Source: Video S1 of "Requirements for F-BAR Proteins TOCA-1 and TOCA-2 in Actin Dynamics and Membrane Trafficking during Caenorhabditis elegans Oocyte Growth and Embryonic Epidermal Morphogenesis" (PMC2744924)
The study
The authors use deletion mutants of the two worm TOCA genes, toca-1 and toca-2, to ask what these proteins do in oocytes and embryos. TOCA proteins bind membranes through an F-BAR domain and bind actin regulators through an SH3 domain.

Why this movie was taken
To follow live embryos of the two genotypes through the period of body shaping. Two panels side by side, labelled in green: left, wild type; right, toca-1;toca-2 double mutant (probably alleles tm2056 and ng11, as in the related figure stills). Nomarski (DIC) transmitted light, no fluorescent marker; grey relief shows cell and tissue texture only. Parts of neighbouring embryos are also in view. Recording started about 300 min after first cleavage. The caption gives one frame per min, 451 frames, 7.5 h, but this file has 349 frames, so the exact interval and end time are uncertain. No clock or scale bar is visible in the frames supplied.

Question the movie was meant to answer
How does each embryo's shape and tissue arrangement change over the recording, and do the two genotypes differ?

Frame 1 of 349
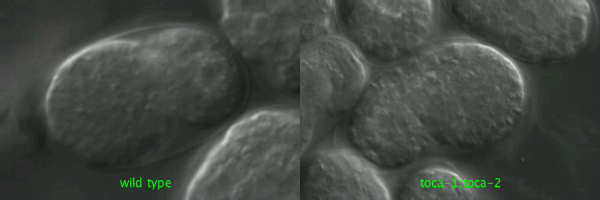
The worm embryo is turning a compact ball of cells into a tube-shaped body inside a rigid eggshell. An epidermal sheet born on the dorsal side spreads around both flanks and seals along the ventral midline, over the neuroblasts. In other work, the leading ventral cells send out protrusions built by branched actin, which needs WAVE and Arp2/3. The closed epidermis then squeezes circumferentially through actomyosin, stretching the embryo along its long axis, while junctions hold the sheet together. TOCA proteins could couple membrane curvature to this actin assembly, or act through membrane traffic that maintains junctions. Removing both tests whether enclosure and elongation need them.

Both embryos are still short and thick, with no folded, worm-like body, so elongation has barely begun, if at all. The wild-type embryo narrows toward one end and draws away from its shell on one side. The double mutant already divides into two broad lobes at an indentation, perhaps an early bean shape, and its outline looks continuous with no cells spilling out. DIC does not resolve epidermal borders here, so I cannot tell whether either ventral side is sealed. The two may also differ in orientation or exact age, so this shape difference is not yet a phenotype.

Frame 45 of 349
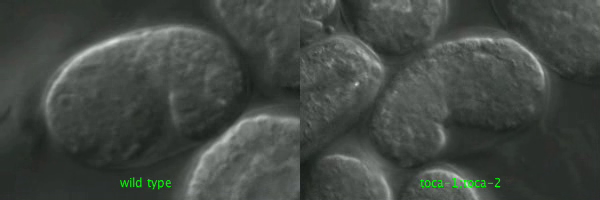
Both embryos have entered the comma stage, so the mutant can begin elongating without either TOCA protein. In each, the smaller lobe, probably the tail, bends ventrally and a shallow indentation deepens into a cleft. The mutant's cleft is distinct first. The wild-type cleft sharpens later, ending with a clear edge between tail and trunk, so the gap the earlier note saw beside its shell was probably the start of this ventral fold.

In other work, epidermal actomyosin contracts around the circumference and internal pressure turns that squeeze into length. The rigid shell makes the lengthening body fold. Bending this early may also reflect cell rearrangement, and DIC cannot separate the two.

The mutant's outline stays continuous, with no cells escaping, though that does not prove the ventral seam is sound. A curved internal boundary appears beneath the surface of its broad, presumably head end. It could be an ordinary tissue border or early separation between tissues, so I would not yet call it a defect.

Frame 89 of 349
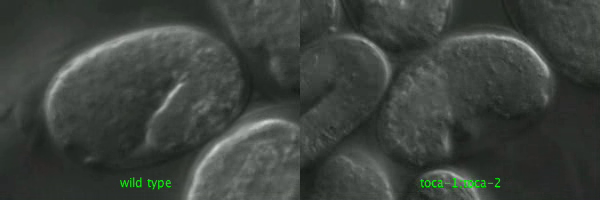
The wild-type embryo is now elongating, while the mutant is losing containment on its ventral side. In wild type, the tail advances steadily along the underside of the trunk and the cleft between them lengthens without breaking, as expected if a sealed epidermis turns circumferential squeeze into length. (Frame 81 repeats frame 1 in this panel; it is a splice, not a return to a rounder body.)

In the double mutant, a small rounded mass, probably extruded cells, emerges from the ventral cleft at about frames 55–57. It persists, then leaves focus from about frame 80, while the cleft stays open. The larger lobe, presumably the head, becomes thinner as its ventral face draws up, yet the body hardly lengthens. The epidermis is therefore probably squeezing without gaining length. The leak site suggests that the ventral seam never closed, or closed with weak junctions and opened as tension rose; DIC cannot distinguish these.

The mutant's neighbour is already folded and changes posture abruptly, so its muscles are probably active. If it shares the genotype, a normal sibling is no surprise: in other work about 13% of toca-1;toca-2 embryos die, during enclosure and elongation [PMC7710025].

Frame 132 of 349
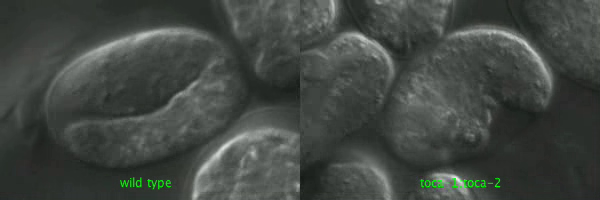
The wild-type embryo turns epidermal squeeze into length, while the mutant loses tissue through its ventral side. In wild type, the tail slides beneath the trunk until its tip nears the head end, roughly the twofold stage. The tail is now a slender, smooth-edged tube, which implies an epidermis that holds under pressure. Change is smooth and slow up to about frame 125. From frame 126 the tail jumps into and out of the focal plane between single frames, so the first muscle contractions have probably begun. In other work twitching starts at about 1.7-fold [PMC13072950].

The double mutant barely lengthens. The mass in its cleft is still there at frame 110, and a second rounded cluster appears on the ventral face of the tail-side lobe from about frame 114; by frame 128 the two form a ragged ventral bulge. The head-side lobe keeps thinning, by about a quarter since frame 45, while the tail-side lobe broadens. The dorsal outline stays smooth, so the failure is local. Probably the remaining epidermis still contracts, but tissue escapes or shifts through the ventral gap. Whether the seam failed to close or tore remains unresolved.

The mutant's folded neighbour keeps changing posture, supporting active muscle there.

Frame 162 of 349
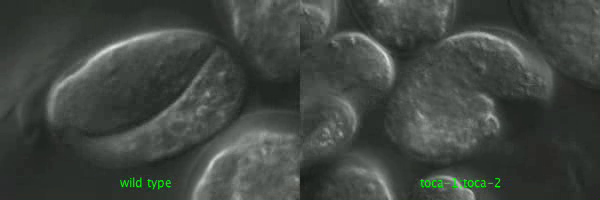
The wild-type embryo now has working muscle, while the double mutant starts to pull away from its shell. By about frame 142 the wild-type tail has reached the head end and curls against the shell, so the body is at or just beyond twofold. Its posture changes between nearly every frame. The tail seems to end partway along the trunk at frames 156–158 because it leaves the focal plane, not because it shortens. Bright granules fill this limb, probably gut. In other work, muscle pulling on the epidermis through hemidesmosome-like attachments is needed to elongate past twofold [PMC13072950].

In the mutant, the smooth dorsal side of the head-side lobe lifts off the shell from about frame 138, and a crescent of fluid is clear by frame 150. The withdrawal is jerky: at frame 139 the edge springs back from the shell, and it partly returns within two frames. That could be a weak muscle twitch or a shove from the active neighbour. The ragged ventral cluster becomes a few smooth, rounded knobs, probably extruded cells rounding up without epidermal cover. Contraction of an epidermis no longer anchored ventrally would explain both. Its folded neighbour moves vigorously, so the failure is not shared by every embryo in this panel, if that one is also mutant.

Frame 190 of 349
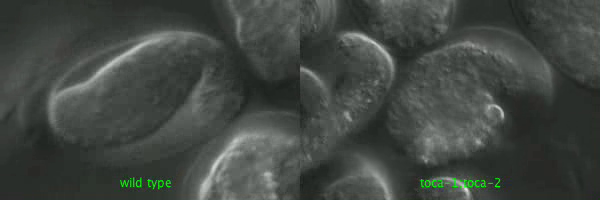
The wild-type embryo is twitching within a closed body, while the mutant's head-side lobe collapses away from its shell. Wild type moves throughout: its granule-filled tail limb slips into and out of the focal plane, ending partway along the trunk at frames 168 and 177 and as a rounded, smooth-edged end beside the head at frames 183 and 185. By frame 190 it has left the focal plane and the opposite body wall is dented away from the shell. Such fast, reversible bends fit muscle contraction. They make length hard to judge in one plane, so I cannot say how much it elongated.

In the double mutant, the lobe that began as the larger one, presumably the head, goes on withdrawing. Its dorsal wall recedes until about frame 182, the crescent of fluid widens, and its surface becomes pebbly. The ventral knobs give way to one smooth, rounded bleb. Probably the epidermis is still contracting without a sealed ventral side, drawing tissue inward as cells round up; cell death or slow tilting could contribute. Small jerks of this lobe fade over the interval, whereas the folded neighbour keeps moving strongly.

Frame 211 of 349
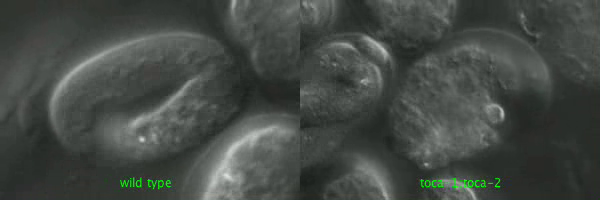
The wild-type embryo is now driven by vigorous muscle contraction inside an intact skin, and its body is probably long enough to fold more than once. Its posture differs in nearly every frame. At frame 201 extra boundaries divide the space beneath the outer limb, at frame 204 the body curves around a central gap, and at frame 207 several rounded profiles crowd one end, probably limbs or a body end cut across by the focal plane. By frame 211 two parallel limbs return, so these are reversible movements. Bright granules, probably gut, lie now in the inner limb (frame 199) and now in the outer one (frames 201–208), so the body rolls as well as bends. The crowded folds suggest a body past twofold, though one plane cannot give its length.

The double mutant shows almost no movement. What remains of its head-side lobe fades into the fluid crescent, leaving a nearly round, pebbly mass. The ventral bleb stays in place and rounds into an almost complete ring. Actomyosin blebs usually retract within minutes, so this is more likely an extruded cell or a stable, perhaps dying, fragment. The folded neighbour still moves, so conditions in this panel permit muscle activity.

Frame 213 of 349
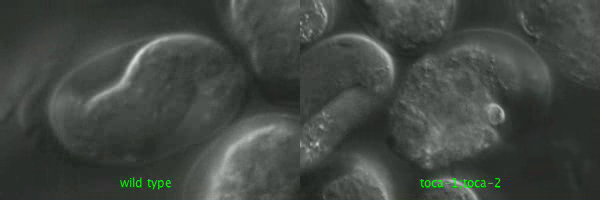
The wild-type embryo is contracting its muscles hard enough to rearrange its whole folded body between consecutive frames, and its skin holds. At frame 211 two limbs lie parallel. One frame later, a straight cleft separates them and another rounded profile lies at one end. By frame 213 the outer body wall has pulled away from the shell in a smooth S-shaped bend. Growth could not remodel the body this fast, whereas muscle bending and rolling through the focal plane could. The unbroken contour shows no leak, as expected of a sealed epidermis that transmits muscle force along the body.

The double mutant does not visibly change: its pebbly mass and ring-like ventral bleb stay in place, which fits an extruded cell or fragment better than a cycling bleb. Its neighbour refolds sharply at frame 212, bringing a limb full of bright granules into focus. These are probably gut granules, suggesting that its intestine has differentiated.

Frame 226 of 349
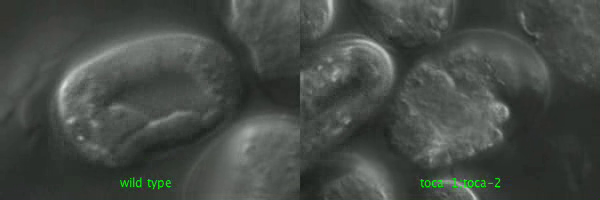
The wild-type embryo keeps rolling and refolding under muscle force, carrying its gut through the focal plane again. At frame 215 two smooth limbs lie along a straight cleft. One frame later bright granules crowd the bend at one end, where they remain or reappear through frame 226. They are probably gut granules in a differentiated intestine. Narrow limbs wrap around a central space, supporting a body past twofold. A small rounded profile pops up between the bend and the shell at frames 216, 223 and 225 and is gone in the frames between, so it is probably a body end cut across, not a leaked cell.

The double mutant stays unelongated but changes shape again. Between frames 219 and 222 a curved edge appears within its pebbly mass, and by frame 226 it bounds a distinct lobe, while small knobs crowd the ventral side around the old bleb. Exposed tissue is probably bunching and rounding up as remaining epidermis contracts. A single muscle twitch or slow tilt could also expose this edge; repeated twitching is not evident. Its folded neighbour keeps moving.

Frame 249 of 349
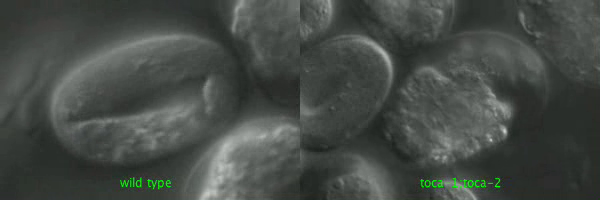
The wild-type embryo keeps bending and rolling its long body inside a sealed skin. At frame 234 a rounded, smooth-edged body end or bend lies beside another limb. By frame 237 a broad limb with an unbroken, arched edge replaces it, and at frame 239 a granule-filled limb, probably gut, lies along the outer side. From frame 241 the animal is quieter but not still: two limbs flanking a long cleft, with gut in the inner one, recur at frames 241, 245 and 249, separated by different postures at frames 243, 246 and 247. It is returning to a favoured fold rather than resting in it.

The double mutant remains short. The notch that marked off its new lobe lasts through frame 249, so a brief twitch is now an unlikely explanation. Rounded blebs persist on the ventral side, and a patch of refractile granules gathers along the ventral margin from about frame 240. Exposed cells are probably rounding up or dying, or exposed gut is coming into view; DIC cannot tell.

Its neighbour still refolds, showing small round profiles at frame 245 that are probably slender limbs in cross-section, so that body has elongated well.

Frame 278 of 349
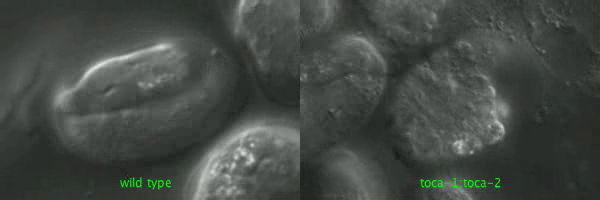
The wild-type embryo goes on rolling within a closed skin. A granule-rich limb, probably carrying gut, sharpens at frame 254. At frame 263 it is replaced by a rounded, smooth-edged profile, probably a bend or body end cutting the focal plane, and by frame 268 the long limb is back. At frame 278 granules line up inside a different limb whose outer wall has pulled away from the shell, the start of a stronger bout of movement. Its contour never breaks. Small round bodies drift between the limbs at frames 250–257, probably loose particles in the fluid rather than a leak.

The double mutant loses more of its visible organization without elongating. Its notch is clear to frame 254. By frame 258 loose, granular cells appear beside it in the fluid crescent, and the ventral blebs look like one smooth bulge. Both changes come with a small jump of the whole mass, so a change of focal plane may have revealed them. The refractile patch on the ventral margin brightens. It could be exposed gut or dying cells; DIC cannot decide. The shell outline fades in one step at frame 271 as surrounding texture changes too, so a focus shift is likelier than rupture.

Its neighbour still refolds, showing rows of probable gut granules along a curved limb.

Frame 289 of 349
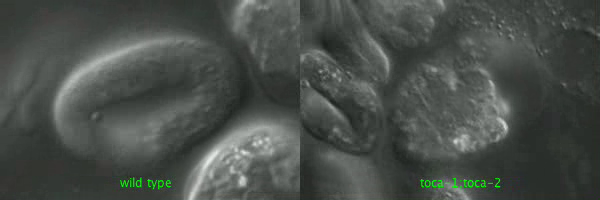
The wild-type embryo keeps flexing its long, sealed body. At frame 280 a granule-bearing limb arches away from the shell; by frame 282 granules appear in the opposite limb, so the body has probably rolled. The limbs press together along a cleft at frame 285, then curve around a central space by frame 287. Small round bodies sit in that space at frames 287 and 289. They are far smaller than the blunt body end that shows nearby at frames 282 and 286, so they are probably loose particles in the fluid, and no leak is evident.

The double mutant hardly changes. Its ventral blebs and refractile granules stay in place, loose cells still lie in the fluid beside it, and by frame 289 a notch is again clear on the same side as before, probably because that edge is back in focus.

Its neighbour moves strikingly: small round profiles at frame 287 give way to a slender, granule-filled loop beside another limb at frame 289. That body is well elongated, though two animals could overlap or one could be leaving its shell. If it shares the genotype, the defect is incompletely penetrant.

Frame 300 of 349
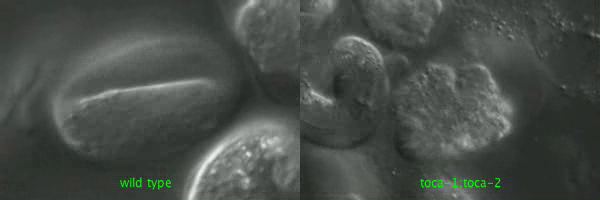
The wild-type embryo is still using muscle to slide and roll its long body within an intact skin. Probable gut granules fill one limb at frame 293 and then leave focus. From frame 295 the body alternates between two shapes. A blunt bend with a short cleft shows at frames 295–297 and 299; a nearly straight boundary spanning most of the shell, where two smooth limbs lie against each other, shows at frames 298 and 300. Switching back and forth between single frames fits muscle flexing and relaxing, not growth.

The double mutant stays short and almost motionless. By frame 300 its notch has deepened between rounded lobes, while the rounded bleb still protrudes from its ventral side. Uncontained tissue is probably still retracting or loosening, although a tilt could contribute.

Its neighbour swings a blunt, granule-bearing bend or body end into a hook. That posture shows strong muscle activity, but does not settle whether one or two animals lie there.

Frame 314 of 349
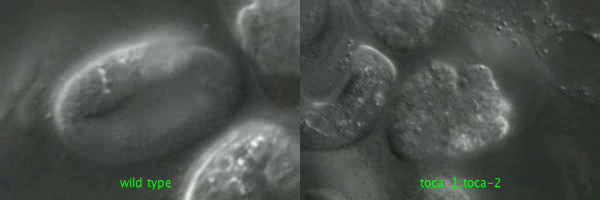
The wild-type embryo is cycling its long, sealed body through a few postures, as repeated muscle bending and rolling in a tight shell would produce. The long boundary of frame 300 gives way to a blunt bend or body end at frame 302. At frame 304 a broad arched limb crosses the shell, and by frame 305 a kinked limb carrying probable gut granules has pulled away from it. The long cleft returns at frame 307, the blunt profile at frame 312, and a granule-bearing limb at frames 309 and 314. The long boundary is therefore a passing contact between limbs. No tissue escapes.

The double mutant keeps its notched, unelongated shape, with no repeated twitching. Its rounded ventral bleb stays in place, as a persistent extruded cell or fragment would.

Its neighbour unbends from the hook into a broader, granule-filled curve by frame 305. Its granules then shift more than its posture, suggesting rolling or gut movement within a contained body.

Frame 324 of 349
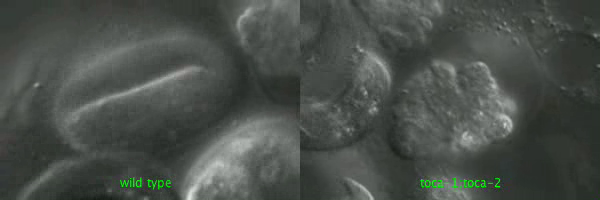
The wild-type embryo is still bending and rolling a long body under muscle force, and its skin holds through the sharpest bends. By frame 316 a limb full of probable gut granules kinks into a V away from its neighbouring limb, yet its contour stays unbroken. One frame later a smooth limb lies along a long cleft. The cleft shows fine irregularities at frame 322, perhaps body-wall wrinkles on the inside of a bend, and is nearly straight again at frame 324. Two small round bodies appear between the limbs only at frame 319. They could be loose cells or polar bodies in the fluid, but similar particles drift outside the shell, so they are not evidence of a leak.

The double mutant stays short, notched and without repeated twitching. Its ventral bleb becomes rounder and more distinct by frame 324, consistent with a persistent extruded cell or fragment, though focus may contribute. Its neighbour keeps alternating between a blunt, smooth-edged bend and a granule-filled curve, so it still has active muscle.

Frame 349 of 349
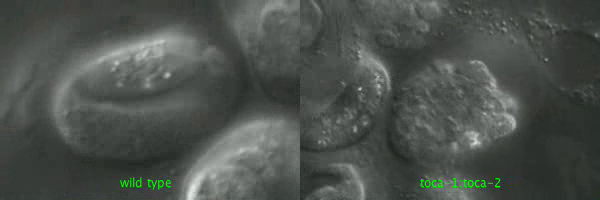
The wild-type embryo ends the movie as a long, muscular, closed body still inside its shell. Its limbs lie along a recurring cleft, with one limb arching sharply at frames 328–330 and 341 and then straightening. Probable gut granules come into focus in the opposite limb at frames 330, 333, 339–342 and 349 and leave again between, so the body is still rolling. A granule-filled, slender animal passes beside its shell within a few frames (about 326–329), probably a hatched larva crawling by.

The double mutant ends short and uncontained. Its notch becomes shallower late on and its ventral bleb loses its ring-like outline but still protrudes, probably through slow slumping or focus drift, with no recovery of shape. Its neighbour coils as a slender, granule-bearing loop at frame 328, so it is well elongated.

Together, the movie fits a TOCA requirement for ventral enclosure or for junctions that hold the seam, rather than for starting to elongate. In other work TOCA-1/2 act with CDC-42 and the branched-actin activator WSP-1 in ventral enclosure [PMC7710025]. One embryo in DIC cannot separate closure from rupture, nor show whether actin or membrane traffic failed first.

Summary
The worm embryo becomes a tube when its epidermis seals along the ventral midline and then squeezes around its circumference. In other work, branched actin drives the sealing, actomyosin the squeeze, and muscle is needed past twofold [PMC13072950]. Recording began about 300 min after first cleavage. At the caption's uncertain one frame per minute, frame numbers approximate minutes elapsed.

Both embryos were short at frame 1 and comma-shaped by frame 45. The wild-type tail then advanced beneath the trunk and reached the head end by about frame 142. From about frame 126 its posture changed between frames, implying active muscle, and its body stayed folded, long and closed to frame 349.

A small mass emerged from the double mutant's ventral cleft at about frame 55, and a second cluster of rounded cells bulged from the tail-side lobe from about frame 114. Its head-side lobe thinned by about a quarter between frames 45 and 130 without the body lengthening, lifted off the shell from about frame 138, and withdrew until about frame 182. It became a pebbly, lobed mass by frame 226. It showed small jerks but no sustained twitching, and no recovery by frame 349.

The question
The movie answers clearly for these two embryos, partly for the genotypes. Wild type changed from a compact body to a long, folded, moving one with an unbroken outline (frames 1, 162, 226, 349). The double mutant began bending (frame 45), exposed cells ventrally (frames 55–162), pulled off its shell (frames 138–182) and stayed short (frames 226–349). The difference therefore emerged after early bending.

This supports a TOCA requirement for ventral enclosure or for holding the seam under tension. DIC does not show the epidermal borders, so failed closure and later rupture remain possible, as do actin and membrane-traffic causes. One embryo per genotype cannot give the defect's frequency.

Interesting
1. The mutant's neighbour folded, moved and became slender (frames 1–328). If it shares the genotype, which is likely but unconfirmed, penetrance is incomplete. That agrees with other work, in which about 13% of toca-2(ng11);toca-1(tm2056) embryos died, during enclosure and elongation [PMC7710025]. Other actin regulators may compensate; scoring genotyped double mutants after depleting WAVE components would test this.

2. The mutant bent, leaked, thinned and then drew inward while its dorsal outline initially stayed smooth (frames 45–182). Remaining epidermis probably kept contracting without a ventral seal; I am moderately confident, since cell death or tilting could contribute. Imaging a junction marker with labelled myosin would date any opening, and lowering myosin activity should reduce the retraction.

3. Refractile granules gathered on the mutant's ventral margin from about frame 240 and stayed to frame 349. They could be gut granules, meaning that intestine differentiated despite failed shaping, or debris from dying cells. Confidence is low. Gut-granule birefringence, an intestinal reporter and a cell-death marker would separate these. Brief jerks of the head-side lobe, such as at frame 139, could be weak twitches or shoves from the neighbour. A muscle reporter with calcium imaging would show whether its later stillness reflects inactive muscle.

